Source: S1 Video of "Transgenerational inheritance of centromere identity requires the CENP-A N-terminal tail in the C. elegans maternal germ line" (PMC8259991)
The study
C. elegans chromosomes are holocentric, with the centromeric histone CENP-A along their whole length. The authors deleted the first 99 amino acids of CENP-A ("Δ-tail") and ask what this N-terminal tail does across generations. FL is full-length CENP-A.

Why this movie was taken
It films the first division of an embryo (F1) from a mother heterozygous for the deletion (CENP-A FL/Δ-tail); a companion movie shows an embryo from a Δ-tail/Δ-tail mother. The F1 embryo may itself be heterozygous or homozygous for Δ-tail; these cannot be told apart at this stage. The single grey channel is KNL-2::GFP, a conserved centromere/kinetochore protein previously reported to be needed for CENP-A to associate with chromatin. Live spinning-disk imaging, 63× objective, 20°C; Methods give stacks of 10 sections 1 µm apart every 10 s. One panel; no clock or scale bar is visible in the frames supplied, and some frames are repeats.

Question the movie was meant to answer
Where is KNL-2 during the first embryonic division, and how does its distribution change over time?

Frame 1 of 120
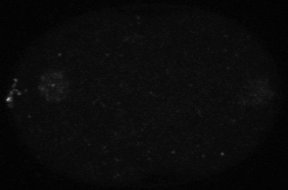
This is a one-cell worm embryo before its first mitosis, with the two parental genomes still in separate pronuclei. The oocyte pronucleus lies near the presumed anterior end, beside a bright cluster at the cortex that is probably polar-body chromatin carrying KNL-2 from the meiotic divisions. The fainter, blurrier patch at the opposite end is most likely the sperm pronucleus, partly out of focus. The cortex dents inward near mid-egg, most clearly on one side, probably the pseudocleavage furrow that worm zygotes form while they polarise.

Normally the pronuclei grow, replicate and condense their DNA, then meet and enter mitosis on a shared spindle. Because the chromosomes are holocentric, CENP-A must be built along their whole length to support kinetochores. KNL-2 is known from other work to be needed for that loading. The egg was stocked by a mother with one full-length CENP-A copy, so it should hold some full-length protein whatever its own genotype. The movie tests whether KNL-2 reaches chromatin under that supply, and when.

At this stage KNL-2 is already enriched in the oocyte pronucleus as a weak, grainy haze above the cytoplasm, and at less than half that amount in the presumed sperm pronucleus. No condensed chromosomes are outlined, which fits interphase or very early prophase. The haze cannot separate chromatin-bound KNL-2 from protein free in the nucleoplasm.

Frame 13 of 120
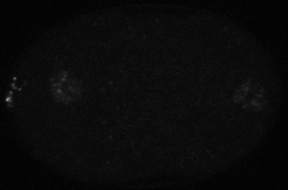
KNL-2 is building up in the sperm pronucleus and becoming unevenly distributed in both, probably because chromatin is starting to condense in early prophase and gathers bound protein into thicker patches. The sperm pronucleus gains about 60% in KNL-2 signal, while the oocyte pronucleus gains only about 15%. Nuclear import of the egg's KNL-2 is a likely cause, though the sperm pronucleus coming into focus could add to it. The oocyte pronucleus turns from a fine haze to a clumpier texture, and the sperm pronucleus shows distinct patches with dark gaps, so more of the KNL-2 is now probably on chromatin. No separate chromosomes can be followed yet.

The second pronucleus matters because, in other work, worm sperm chromatin arrives without CENP-A. Its KNL-2 is therefore probably drawn from the egg's supply. Small KNL-2::GFP specks scattered in the cytoplasm become much scarcer over the same interval; whether they feed the pronuclei or simply disperse is not shown.

Both pronuclei creep inward by about a third of the oocyte pronucleus's width while the polar-body cluster stays put. This probably is the slow opening phase of migration, before the faster dynein-driven run along sperm-centrosome microtubules. The presumed pseudocleavage dent is still present at mid-egg.

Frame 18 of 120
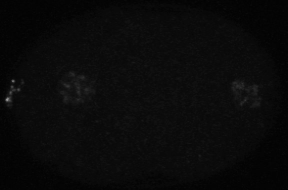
Chromatin in both pronuclei continues to condense, and KNL-2 is going with it. In the oocyte pronucleus the clumps are resolving into short, thick strands separated by darker nucleoplasm. The sperm pronucleus shows sharper patches and a short streak around its gaps. The oocyte pronucleus gains less than a tenth in KNL-2 signal, so there its change is mostly KNL-2 gathering with compacting chromatin. The sperm pronucleus gains about a quarter, both in total and in its brightest patches, so it is probably still being supplied from the egg, although focus may contribute. Strands strengthen the case for chromatin-bound protein, but single chromosomes cannot yet be traced, and chromosomes moving through the focal plane change some of the detail.

The oocyte pronucleus has moved steadily inward, by about a third of its width, while the sperm pronucleus has shifted much less. That asymmetry fits the usual worm pattern: the sperm pronucleus stays near its cortex with the centrosomes, while the oocyte pronucleus travels toward it, early on probably helped by cytoplasmic flow. Most of the egg still separates them, so the fast run has probably not begun.

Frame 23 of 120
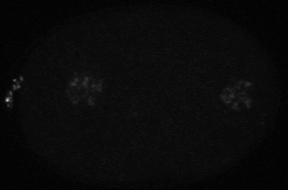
The sperm pronucleus now moves away from its end of the egg after a near pause. Over this interval it moves inward by roughly a quarter of its width, at least as far as the oocyte pronucleus moves toward it. The brightest polar-body spot stays put, so this is not drift of the whole embryo. The growing sperm asters, unlabelled here, are probably moving it off the cortex. Both pronuclei advance in small, steady steps and remain far apart, so there is still no sign of the fast run. The mid-egg dent in the cortex is flattening out, as expected when pseudocleavage ends.

Condensation continues: KNL-2 forms short, thick segments around widening dark gaps in the oocyte pronucleus, and curved strands in the sperm pronucleus. The sperm chromatin's signal has crept up to a little over three-quarters of the oocyte's, which suggests it carries substantial KNL-2, probably from the egg's supply, although focus limits the comparison. Individual chromosomes still cannot be traced.

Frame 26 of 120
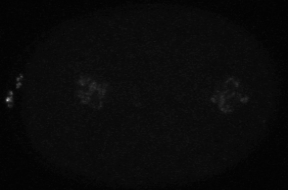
The two pronuclei keep closing on each other. Each advances by about a fifth of its width while the brightest polar-body spot stays fixed. That is about as far as over the longer previous interval, so migration may be quickening, but uncertain frame timing and shifting outlines make this tentative. The near-equal advance argues against a one-sided run by the oocyte pronucleus. Microtubules from the sperm asters are probably drawing it in while those asters move off the posterior cortex with the sperm pronucleus, but neither is labelled.

The sperm chromatin now lies in curved, KNL-2-bearing strands around a larger dark interior, with one patch apart on its posterior side. This fits condensing chromosomes spread near the nuclear envelope as the pronucleus swells, though a change in the plane of focus could open the same gap. The oocyte strands are rearranged but no clearer. Neither genome brightens, so KNL-2 still appears to be held on reorganising chromatin, with no visible new loading.

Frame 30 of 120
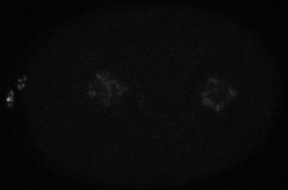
The two pronuclei are drawing together faster, and the oocyte pronucleus now leads. It advances by nearly half its width while the sperm pronucleus covers about a third, with most of both moves late in the interval. The brightest polar-body spot stays put. The near-equal advance I noted last time has therefore not lasted. This fits the start of a dynein-driven pull along sperm-aster microtubules, with the asters and sperm pronucleus also centring. About two pronuclear widths still separate them.

In the sperm pronucleus, KNL-2 patches now form a broken ring around an interior almost free of strands, though still hazier than the cytoplasm. The persistent opening strengthens the idea that condensing chromosomes lie near the nuclear envelope, and the haze suggests that some KNL-2 remains free in the nucleoplasm, unless it comes from chromosomes out of focus. The oocyte pronucleus spans more of the egg's long axis, and its KNL-2 forms longer, branching strands, probably overlapping chromosomes. Neither genome clearly brightens, so KNL-2 appears to stay on chromatin through prophase without an obvious new wave of loading.

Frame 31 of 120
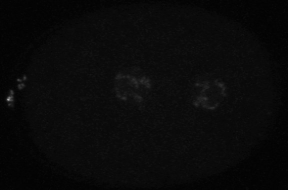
The oocyte pronucleus is now in its fast run. In a single frame step it advances by about two-thirds of its width, more than over the whole previous interval, while the sperm pronucleus moves toward it by only about a quarter. The polar-body chromatin stays fixed, so the egg itself has not shifted. The gap shrinks from about two pronuclear widths to little more than one. Known worm biology points to dynein on the oocyte pronucleus walking along sperm-aster microtubules, faster as it gets closer to the centrosomes, while those asters and the sperm pronucleus centre more slowly. Neither motor nor microtubules are labelled here.

KNL-2 travels with the chromatin through this run. In the oocyte pronucleus it now lies in curved, slightly beaded strands around a darker interior, resembling the sperm pronucleus, so both genomes probably have condensing chromosomes near the nuclear envelope. Rotation or a different focal plane could contribute. Neither genome clearly brightens, giving no sign of new loading.

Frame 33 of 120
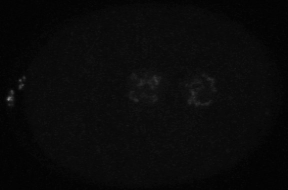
The pronuclei are still converging, but the oocyte pronucleus has slowed. It advances by about a third of its width over this interval, against two-thirds in the single step before, while the sperm pronucleus comes forward by about a quarter. Less than one pronuclear width now separates them, and they are set to meet posterior of the egg's middle, as is usual in worms. My suggestion that the run speeds up near the centrosomes is not supported here. Dynein pulling along sperm-aster microtubules remains the likely driver.

KNL-2 stays with the chromatin. In the sperm pronucleus it follows curved strands around an interior that is darker than the strands but clearly above the cytoplasm. Much of the KNL-2 is therefore on chromosomes, with some probably still free in the nucleoplasm; chromosomes above or below the focal plane could add to that haze. The oocyte strands form upper and lower groups with a darker gap between them, with overall signal slightly lower, probably from a focus shift rather than KNL-2 loss. Chromosomes still overlap, and the pronuclei have not yet met.

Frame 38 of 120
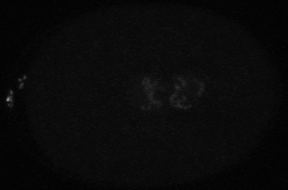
The pronuclei are reaching each other, and the sperm pronucleus now makes almost all of the move. It advances by nearly half its width, while the oocyte pronucleus gains only about a tenth and then stalls, reversing the earlier lead. The chromatin masses are now separated by only about a quarter of a pronuclear width, just posterior of mid-egg. Their centres are closer than one pronuclear width, so the envelopes, which KNL-2 does not mark, probably already touch. The sperm pronucleus is probably being carried forward as its asters centre; the oocyte pronucleus has probably reached those asters, though neither is labelled.

The chromosomes are also rearranging. In the oocyte pronucleus, the two strand groups have become one narrow, irregular column across the egg's long axis, with faint KNL-2 haze on both sides of it, through chromosome movement, pronuclear rotation or a focus shift. The sperm chromatin keeps a convoluted anterior band and a separate posterior arc around a darker interior. KNL-2 remains on both genomes without brightening, so the pronuclei approach meeting with KNL-2 retained and no visible new loading. The chromosomes have not aligned on a shared plate.

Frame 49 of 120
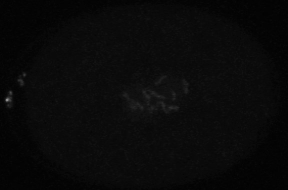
The pronuclei have met and now move as a pair back toward the anterior, reaching about mid-egg. The sperm pronucleus first closes the last gap while the oocyte pronucleus stalls; the oocyte pronucleus then reverses, and both shift anteriorly at a similar, steady pace. This fits centration, in which dynein is thought to pull the joined pronuclei and their centrosomes forward along aster microtubules. The pair's axis is slightly tilted, which may mark the start of the rotation that brings the centrosomes onto the egg's long axis, but that is tentative.

Condensation has advanced enough for separate rods to appear, most clearly in the sperm pronucleus. KNL-2 runs along each rod rather than forming a single spot, as expected for holocentric chromosomes. The oocyte chromosomes still overlap. The sperm rods remain spread around a dark interior, so the envelope has probably not yet broken down. KNL-2 still shows no clear gain, and no plate has formed.

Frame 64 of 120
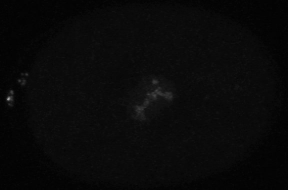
The embryo has probably gone from late prophase into prometaphase, and its chromosomes are gathering between the spindle poles. For most of the interval KNL-2 outlines ever shorter, thicker rods, several still curved along the sperm pronucleus's edge. Then, within the last few frames, that open arrangement collapses into a narrow oblique band. Such an abrupt change fits nuclear envelope breakdown, with spindle microtubules capturing and congressing the chromosomes, though neither is labelled. The band is still bent and one KNL-2-positive body lies off it, so alignment is incomplete.

The joined pronuclei had already tilted progressively while staying near mid-egg, which strengthens the earlier hint of rotation. The band keeps that tilt, so the unseen spindle axis is probably still oblique.

KNL-2 stays on the chromosomes throughout. The band is brighter than the separate rods, but crowding could explain that without new loading. The faint haze around it may be unbound KNL-2 or out-of-focus chromosomes.

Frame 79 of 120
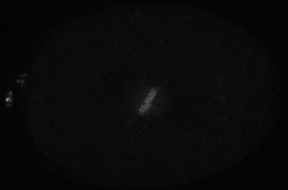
The chromosomes have finished congressing and form a compact metaphase plate near mid-egg, so both parental genomes are probably aligned on one spindle. Early on they still spread in uneven clumps and a loop around the band. They then draw together, with one KNL-2-positive body lingering beside the band before it can no longer be seen apart. The band straightens last. Balanced pulling and pushing by unlabelled spindle microtubules probably drives this, which suggests working kinetochores under the mother's mixed CENP-A supply.

KNL-2 runs the full length of the plate, with a hint of two parallel lines. In worm mitosis, holocentric sister kinetochores face opposite poles along the plate's two sides, so this may be that arrangement, barely resolved.

The plate also turns somewhat closer to perpendicular to the egg's long axis, mostly late, so spindle rotation is continuing but incomplete. Faint haze persists around the plate, more likely unbound KNL-2 in the spindle region now that the chromosomes are compact. Sister chromatids have not visibly separated, and KNL-2 shows no clear gain beyond crowding.

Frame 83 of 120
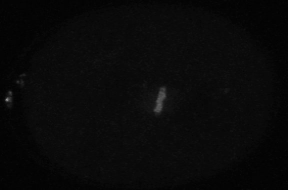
The metaphase spindle is probably being drawn toward the posterior while it turns further onto the egg's long axis. The plate shifts steadily from about mid-egg to just posterior of it, by about two-fifths of its own length, while the polar-body chromatin stays fixed. In worm zygotes, PAR polarity gives the posterior cortex stronger dynein-based pulling on astral microtubules, which displaces the spindle and makes the first division unequal. That cause is inferred, since poles and microtubules are unlabelled.

The plate also turns about half of the remaining way to perpendicular, from roughly 30° off to 15° off, more in the first half of the interval than the second, so the spindle is approaching its final alignment.

The chromosomes stay packed together, which fits a spindle still holding sister chromatids under balanced tension; anaphase has not visibly begun. KNL-2 remains along the whole plate without a clear gain. The surrounding haze weakens by about a quarter while the plate stays sharp, so unbound KNL-2 is probably dispersing from the spindle region rather than going out of focus. The two-line pattern is no clearer.

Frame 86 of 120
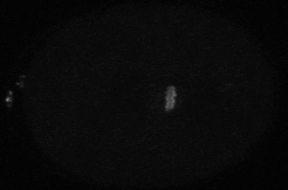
The sister kinetochores have resolved into two KNL-2 lines along the plate, so the embryo is probably at the very start of anaphase. The plate stays narrow for most of the interval, then widens by roughly a quarter in the last step, with a thin dim gap along most of its length. This makes the two-sided arrangement I suspected earlier much more convincing: holocentric sisters face opposite poles, each with KNL-2 along its length. The lines remain close, so strong metaphase tension or a more edge-on view could explain the gap without cohesin having yet been cut.

The chromosomes also shift posteriorly by a bit over a third of the plate's length, mostly in the last step, and turn gradually to within about 10° of perpendicular to the egg's long axis. Both fit continued, stronger posterior cortical pulling on the unlabelled spindle. KNL-2 is shared between the two lines without clear gain or loss, and no chromosome visibly lags. The haze around the plate falls by nearly half, so little unbound KNL-2 is left near the spindle.

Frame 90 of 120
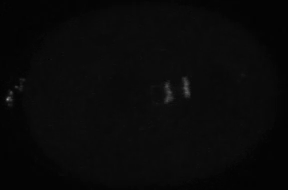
The sister chromatids have separated, so the embryo is now clearly in anaphase and cohesin has presumably been cleaved. The two closely spaced KNL-2 lines part in two abrupt steps, until the gap between them approaches the length of a set. That confirms the anaphase onset suspected last time. Both sets keep KNL-2 along their length, with similar signal and no visible bridge or laggard. Each is dimmer than the old plate, as expected when one pool is split in two, so there is no sign of new loading.

The anterior set hardly moves while the posterior set travels toward its pole. Separation is therefore combined with a continued posterior shift of the whole spindle. In worm zygotes, spindle elongation, with cortical dynein pulling harder on the posterior pole, is a main driver, and a preprint reports that chromosomes also move toward their poles in early anaphase [PMC12621997]. The posterior set also swings sideways, tilting the division axis again, perhaps as the posterior pole begins to rock. The anterior set's ends bend toward its pole, probably reflecting uneven spindle forces along the set.

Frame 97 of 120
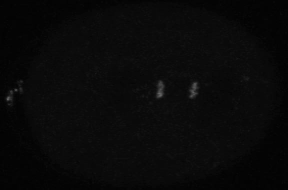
The two chromosome sets keep separating through anaphase, and the spindle carrying them now rocks from side to side. The distance between them grows by about three-quarters, fastest in the first step. Unlike before, the anterior set also moves toward its own pole, about as far as the posterior set does, so the separation is now two-way rather than a shift of the whole spindle. KNL-2-poor zones just beyond each set probably mark the spindle poles; they move apart much less than the sets do, so poleward chromosome movement probably adds to spindle elongation here, although their edges are vague.

Both sets swing to one side, back past their starting line, then partly return, with the posterior set moving somewhat more, while the polar-body chromatin stays fixed. This supports the earlier hint of rocking. In worm zygotes, opposing cortical dynein pulls on astral microtubules cause such oscillations, strongest at the posterior pole; these pullers are unlabelled here.

KNL-2 remains on both sets with similar signal and no visible bridge or laggard. The sets become shorter and more compact, and the anterior bend largely straightens, so slightly brighter patches probably reflect chromosome packing rather than new loading.

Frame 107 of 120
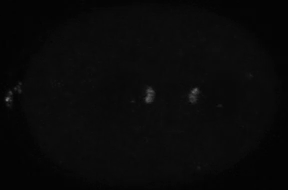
The embryo is now probably in late anaphase. The two chromosome sets still move apart, but more slowly: by about a third over this longer interval, in small, steady steps. The anterior set makes almost all of that progress, while the posterior set ends about where it began along the egg's axis. The even two-way movement I described last time has therefore not lasted. The KNL-2-poor zones presumed to mark the poles show the same bias: the anterior one advances about as far as its chromosomes, the posterior one much less. Spindle elongation, now taken up mostly toward the anterior, can therefore account for the separation.

The rocking continues, with repeated sideways reversals. The posterior set swings by up to roughly two-thirds of its own length, more than the anterior set, and at times the two tilt the division axis. This fits stronger posterior cortical pulling by dynein.

KNL-2 stays on both sets, with no visible bridge or laggard. Both look somewhat broader, which may be early loosening of the chromatin or a change of viewing angle. No clear KNL-2 gain, reformed nucleus or cleavage furrow is visible yet.

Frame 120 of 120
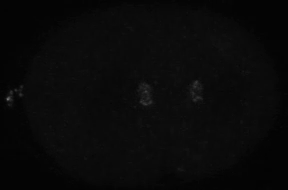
The embryo is probably in telophase: the two chromosome sets are loosening into daughter nuclei while the egg begins to cleave. In small steps, mostly after the first third of the interval, each set grows by about 40–55% in length and also broadens, while its compact KNL-2 signal gives way to dimmer, grainy patches. Both sets do this together, so the broadening noted last time was probably early decondensation. Nuclear envelopes are probably re-forming, but they are unlabelled.

The brightest KNL-2 patches fall to about half, yet the total on each set drops only by roughly 5–15%. Dilution of much the same KNL-2 through looser chromatin therefore explains most of the dimming, with minor loss or bleaching possible; no burst of loading is visible.

Elongation has nearly finished, with the sets gaining only about a sixth in separation. The posterior set makes one last sideways swing, then settles, as expected when cortical pulling wanes. On one side of the egg the cortex starts to dent inward beside the gap between the sets, posterior of mid-egg. This is probably the cleavage furrow beginning to ingress, one-sided in this view and still shallow, and its position foreshadows an unequal division. KNL-2 stays detectable on chromatin into the forming daughter nuclei.

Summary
A one-cell worm embryo, using its mother's protein supply, unites two parental genomes and segregates them while KNL-2 marks their chromatin. No clock is shown. Images repeat in a regular pattern, so if distinct images are 10 s apart the movie spans about 12 minutes and each frame about 6 s.

KNL-2 begins as a grainy nuclear haze (frame 1), while a mid-egg dent that is probably pseudocleavage relaxes by about 25. It gathers into strands as the chromosomes condense (13–49). The pronuclei approach, with the oocyte pronucleus running fastest at 30–31. They meet at about 38–42 and centre together, probably drawn by dynein along sperm-aster microtubules. The envelopes probably break down at about 60–62, and the chromosomes form a plate by 79. The plate shifts posteriorly and turns across the long axis (79–86), as expected from stronger posterior cortical pulling. Sister KNL-2 lines resolve at 86, roughly two and a half minutes after presumed envelope breakdown, and separate by 90. The spindle rocks and lengthens (90–107), and the sets loosen in probable telophase (107–120), when a furrow starts on one side.

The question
KNL-2 is in both pronuclei from the start. It lies along condensing chromosomes in prophase (clearest at 49), along the whole metaphase plate with two lines by 86, and on both separating sets from 90. It is still detectable on the loosening chromatin at 120. Its pattern follows chromosome shape, with no visible absence. An unbound-looking haze fills the nucleoplasm, surrounds the forming plate and largely disappears by 90.

The clearest change in amount is early: sperm-pronucleus KNL-2 roughly doubles by 18, then both pronuclei hold nearly steady. Later changes mostly fit crowding and dilution, but focus and bleaching limit this. In the companion embryo from a Δ-tail/Δ-tail mother, KNL-2 also enters both pronuclei but becomes an even haze with no strands as they meet; it marks chromosomes only later, as scattered foci on stretched masses. With one embryo each, this suggests that full-length maternal supply allows KNL-2 onto chromatin in prophase, not that it is needed for nuclear entry. It fits reports that KNL-2 binds the CENP-A tail directly and that each needs the other on chromatin [PMC8714079].

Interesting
1. KNL-2 in the sperm pronucleus rises from under half of the oocyte's level (1) to over four-fifths (26–38). Because worm sperm chromatin is reported to lack CENP-A, the egg probably equips it from scratch. I am confident about the presence, less about the rise, which focus could exaggerate. Tagging KNL-2 in only one parent and measuring whole stacks from fertilisation would test both.

2. KNL-2 stays on chromosomes through metaphase and anaphase, as in fixed worm embryos [PMC8714079], whereas the human Mis18 complex, which includes its relative M18BP1, is kept disassembled in mitosis and returns to centromeres from anaphase [PMC5245964]. One frog M18BP1 form also stays at metaphase centromeres [PMC13021935]. Worm KNL-2 may also maintain kinetochores, separately from loading. Persistence is clear; the role is a guess. Photobleaching at metaphase would show whether it is stable or exchanging, and rapid degradation in prophase would test its need.

3. The presumed polar-body chromatin keeps bright KNL-2 throughout (1–120), although discarded. It may be trapped from meiosis, but aggregates or autofluorescence are possible; my confidence is low. A DNA marker, an untagged control and filming from meiosis would distinguish these.

